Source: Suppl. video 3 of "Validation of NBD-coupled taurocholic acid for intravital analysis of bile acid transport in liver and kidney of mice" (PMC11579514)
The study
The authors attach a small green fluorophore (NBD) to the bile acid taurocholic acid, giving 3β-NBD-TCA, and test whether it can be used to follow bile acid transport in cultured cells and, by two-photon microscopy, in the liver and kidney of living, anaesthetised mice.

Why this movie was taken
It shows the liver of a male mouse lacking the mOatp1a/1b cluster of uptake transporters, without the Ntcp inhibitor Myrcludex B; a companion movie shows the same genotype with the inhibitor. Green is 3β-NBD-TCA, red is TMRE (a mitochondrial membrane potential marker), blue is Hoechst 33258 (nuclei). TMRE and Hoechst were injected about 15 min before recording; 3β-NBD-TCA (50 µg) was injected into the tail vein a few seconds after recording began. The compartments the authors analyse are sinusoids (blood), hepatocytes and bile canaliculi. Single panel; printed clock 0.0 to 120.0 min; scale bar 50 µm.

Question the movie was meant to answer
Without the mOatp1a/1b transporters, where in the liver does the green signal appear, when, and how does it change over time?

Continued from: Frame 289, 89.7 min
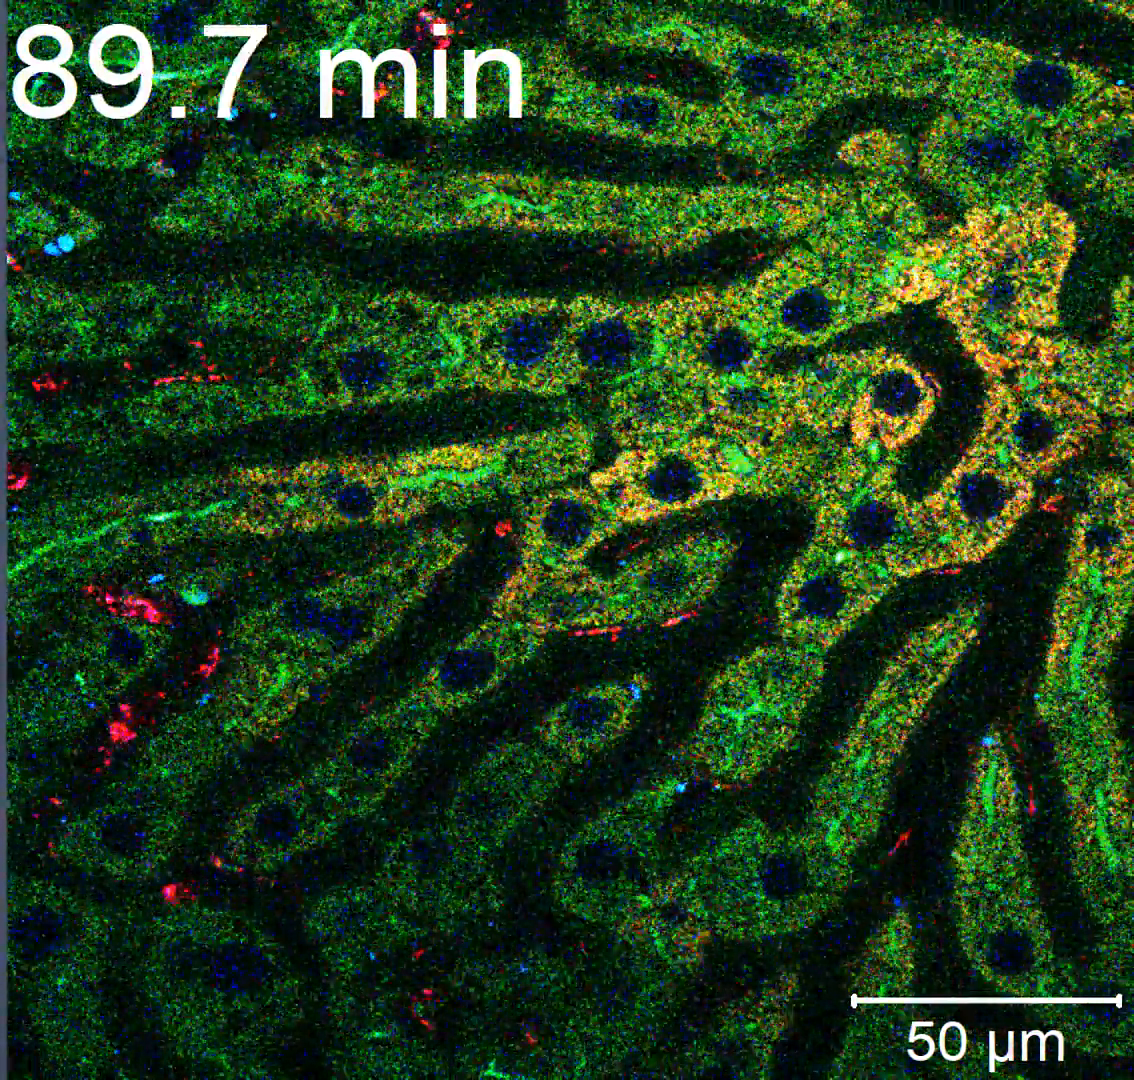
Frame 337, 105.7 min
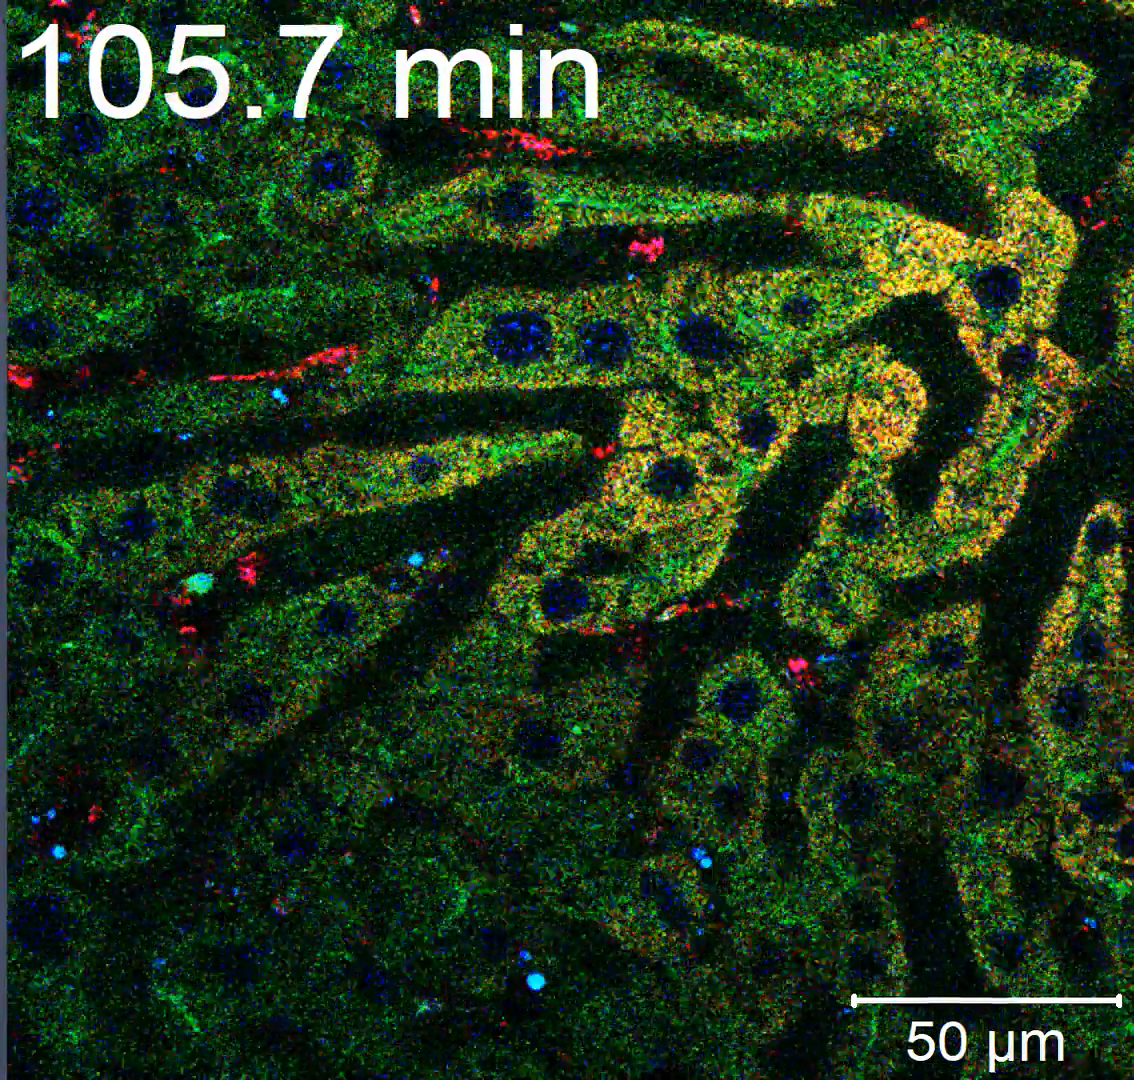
The hepatocytes are still in slow clearance. 3β-NBD-TCA remains in the cytoplasm, bile canaliculi outshine it and the sinusoids stay dark, so there is still no visible return of label to blood.

The narrow plates beside the forked sinusoid support the focal explanation. Their canaliculi are clear again soon after 89.7 min, then several leave view by 105.7 min as different nuclei appear. From about 97 min the imaging plane becomes unsteady, and it settles at a different level near 99 min. A canaliculus is in view beside the curved sinusoid by 98.4 min, in the place where one showed briefly at 87.4 min, and another runs along a plate between two parallel sinusoids by 105.7 min, when the plane moves again. The plane is therefore cutting a persistent three-dimensional network differently, and bile flow need not have changed. Dimming in the downstream, TMRE-poor plates is equally hard to assign to clearance.

TMRE has fallen well below its starting level but remains strongest in the central plates, so those hepatocytes probably keep some mitochondrial potential. A TMRE-bright cell appears in a long straight sinusoid by about 97 min, shifts roughly 8 µm between 100.4 and 103.0 min while neighbouring nuclei hold position, then stays put. It is too slow to be carried freely by blood, so it is probably a crawling immune cell.

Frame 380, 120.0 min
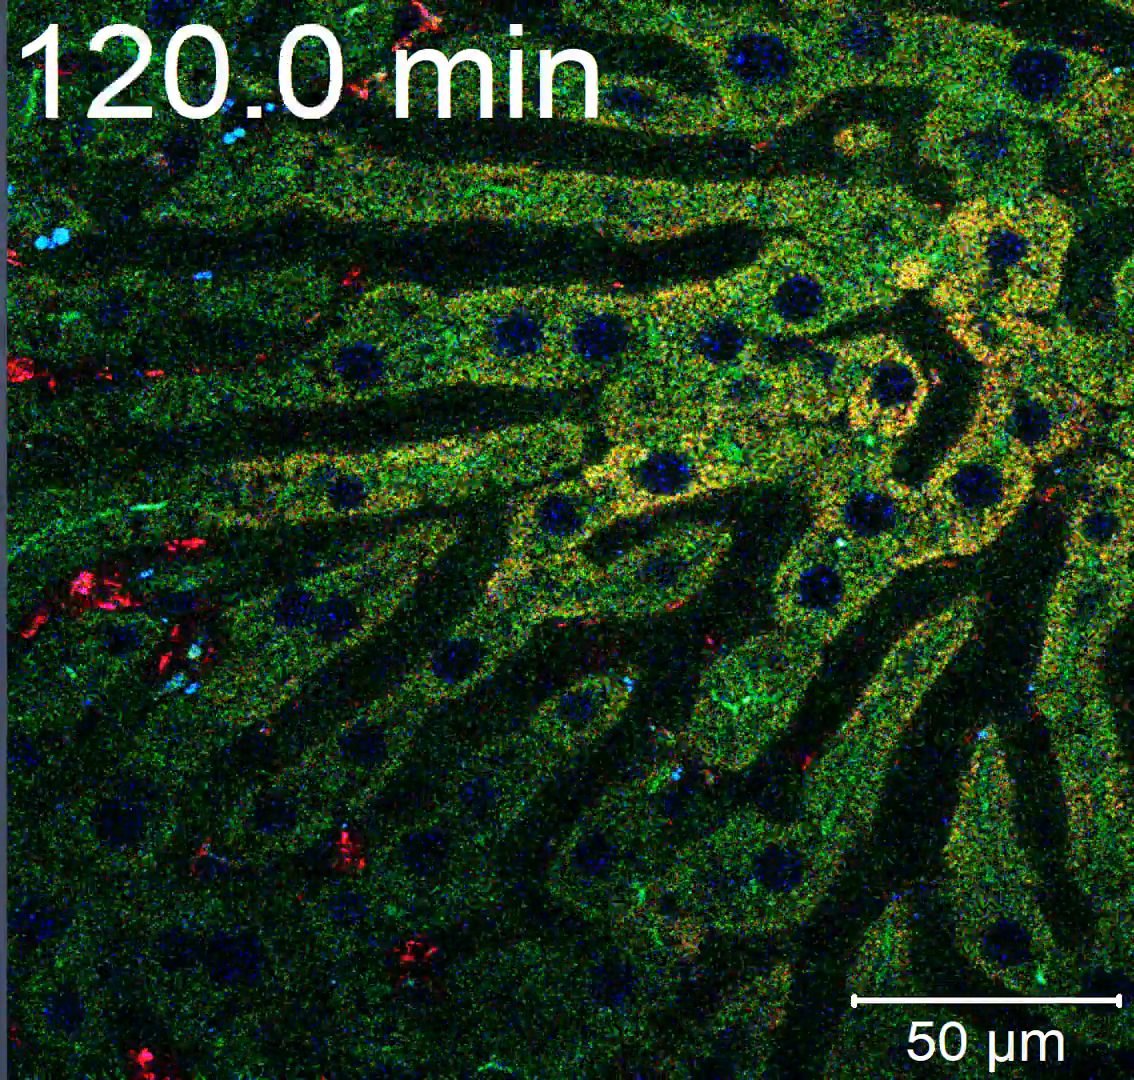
The hepatocytes end the recording still in slow clearance: two hours after injection the upstream, TMRE-rich cells keep roughly a quarter of their peak label above the pre-injection signal, while downstream plates are close to that starting level. The sinusoids stay dark. The apparent rearrangement of plates is not remodelling. The imaging plane moves through other depths until about 108.4 min, when whole sets of nuclei and sinusoids swap together, then returns close to its depth of the mid-90s by 109.4 min and holds. The canaliculus beside the curved sinusoid leaves view, while a small branched one seen earlier returns in its plate, with fainter midline segments nearby. Dimmer bile signal therefore cannot be read simply as emptying.

TMRE still labels hepatocytes around the curved sinusoid, so these probably remain polarised. In the downstream sinusoids TMRE-bright bodies regroup within minutes, consistent with mobile immune cells, though small focal shifts contribute.

Overall, without Oatp1a/1b, label passes from blood into hepatocytes within about two minutes and is distinct in canaliculi by about 20 min. In the companion movie of this genotype with the Ntcp inhibitor, sinusoids stay bright for over 100 min and hepatocytes barely fill, so Ntcp is the main remaining route. In the wild-type movie, blood clears about twice as fast and canaliculi are clear by about 12 min, but each condition is a single animal here.

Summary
Hepatocytes move bile acids from sinusoidal blood, through their cytoplasm, into bile canaliculi. At 0.0 min, TMRE fills the hepatocytes, showing polarised mitochondria, and 3β-NBD-TCA is not yet evident. The label enters the sinusoids at about 0.4 min, first among the TMRE-rich plates, which are therefore upstream and probably periportal. Hepatocytes brighten within seconds, outshine blood by about 2 min and level off at 7 to 8 min, while blood falls halfway to baseline by about 5 min. Canaliculi are hinted at by 12 to 15 min and distinct along plate midlines by about 20 min, mainly because cytoplasm drains around lines that stay bright. From about 40 min clearance is slow and blood stays dark. Upstream hepatocytes retain label longest, about a quarter of the peak at 120 min, while downstream plates return close to their starting level. Focal shifts, notably at 97 to 109 min, swap canaliculi in and out of view, so late canalicular dimming does not prove emptying. TMRE fades unevenly and lasts longest around the curved sinusoid.

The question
Without Oatp1a/1b, the label appears in sinusoids at about 0.4 min, in hepatocyte cytoplasm within seconds and above blood level by about 2 min, and in canaliculi from about 12 to 15 min, clearly by about 20 min. Blood clears first; the cytoplasm then declines slowly, and some label persists upstream at 120 min. The movie answers where, when and in what order clearly (0.4 to 25.7 min; then 57.7 and 73.7 min). It answers late kinetics only partly, because focal shifts and possible bleaching affect brightness. It shows that Oatp1a/1b is not essential. The companion movies add the rest, with one animal each: with Myrcludex B in this genotype, sinusoids stay bright for over 100 min and hepatocytes barely fill, so Ntcp carries most of the uptake; in the wild type, blood is half cleared by about 2.3 rather than 5 min, and canaliculi are clear by about 12 min. Whether that slowing is due to the missing transporters needs more animals.

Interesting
1. Upstream hepatocytes retain label for two hours while blood looks dark and downstream cells clear. Upstream cells may bind more, export less, or be first to take back label recirculating from the gut. The zonal difference is fairly certain, its cause unknown. Bile duct cannulation, plasma measurements, zonal markers and photobleaching recovery could separate these.

2. Hepatocytes lose TMRE unevenly: downstream plates start weaker and lose a larger share than those around the curved sinusoid. The order in which label arrives supports a periportal to pericentral gradient, and stronger periportal TMRE is known from other mouse livers (PMC10902380). TMRE also fades in the wild-type and Myrcludex B movies, so the fading is not specific to this animal; dye efflux, bleaching or falling potential could each cause it. Zonal markers (glutamine synthetase, E-cadherin), z-stacks and P-glycoprotein inhibition would help.

3. TMRE-bright, NBD-poor cells persist, crawl or pass in sinusoids. Clusters in the downstream sinusoids are present by about 20 min and again at the end, without a clear net increase, so the movie does not show recruitment. They may be Kupffer cells and leukocytes. Motion is fairly certain, identity is not. F4/80 and Ly6G labelling, with lower laser exposure, would test this.

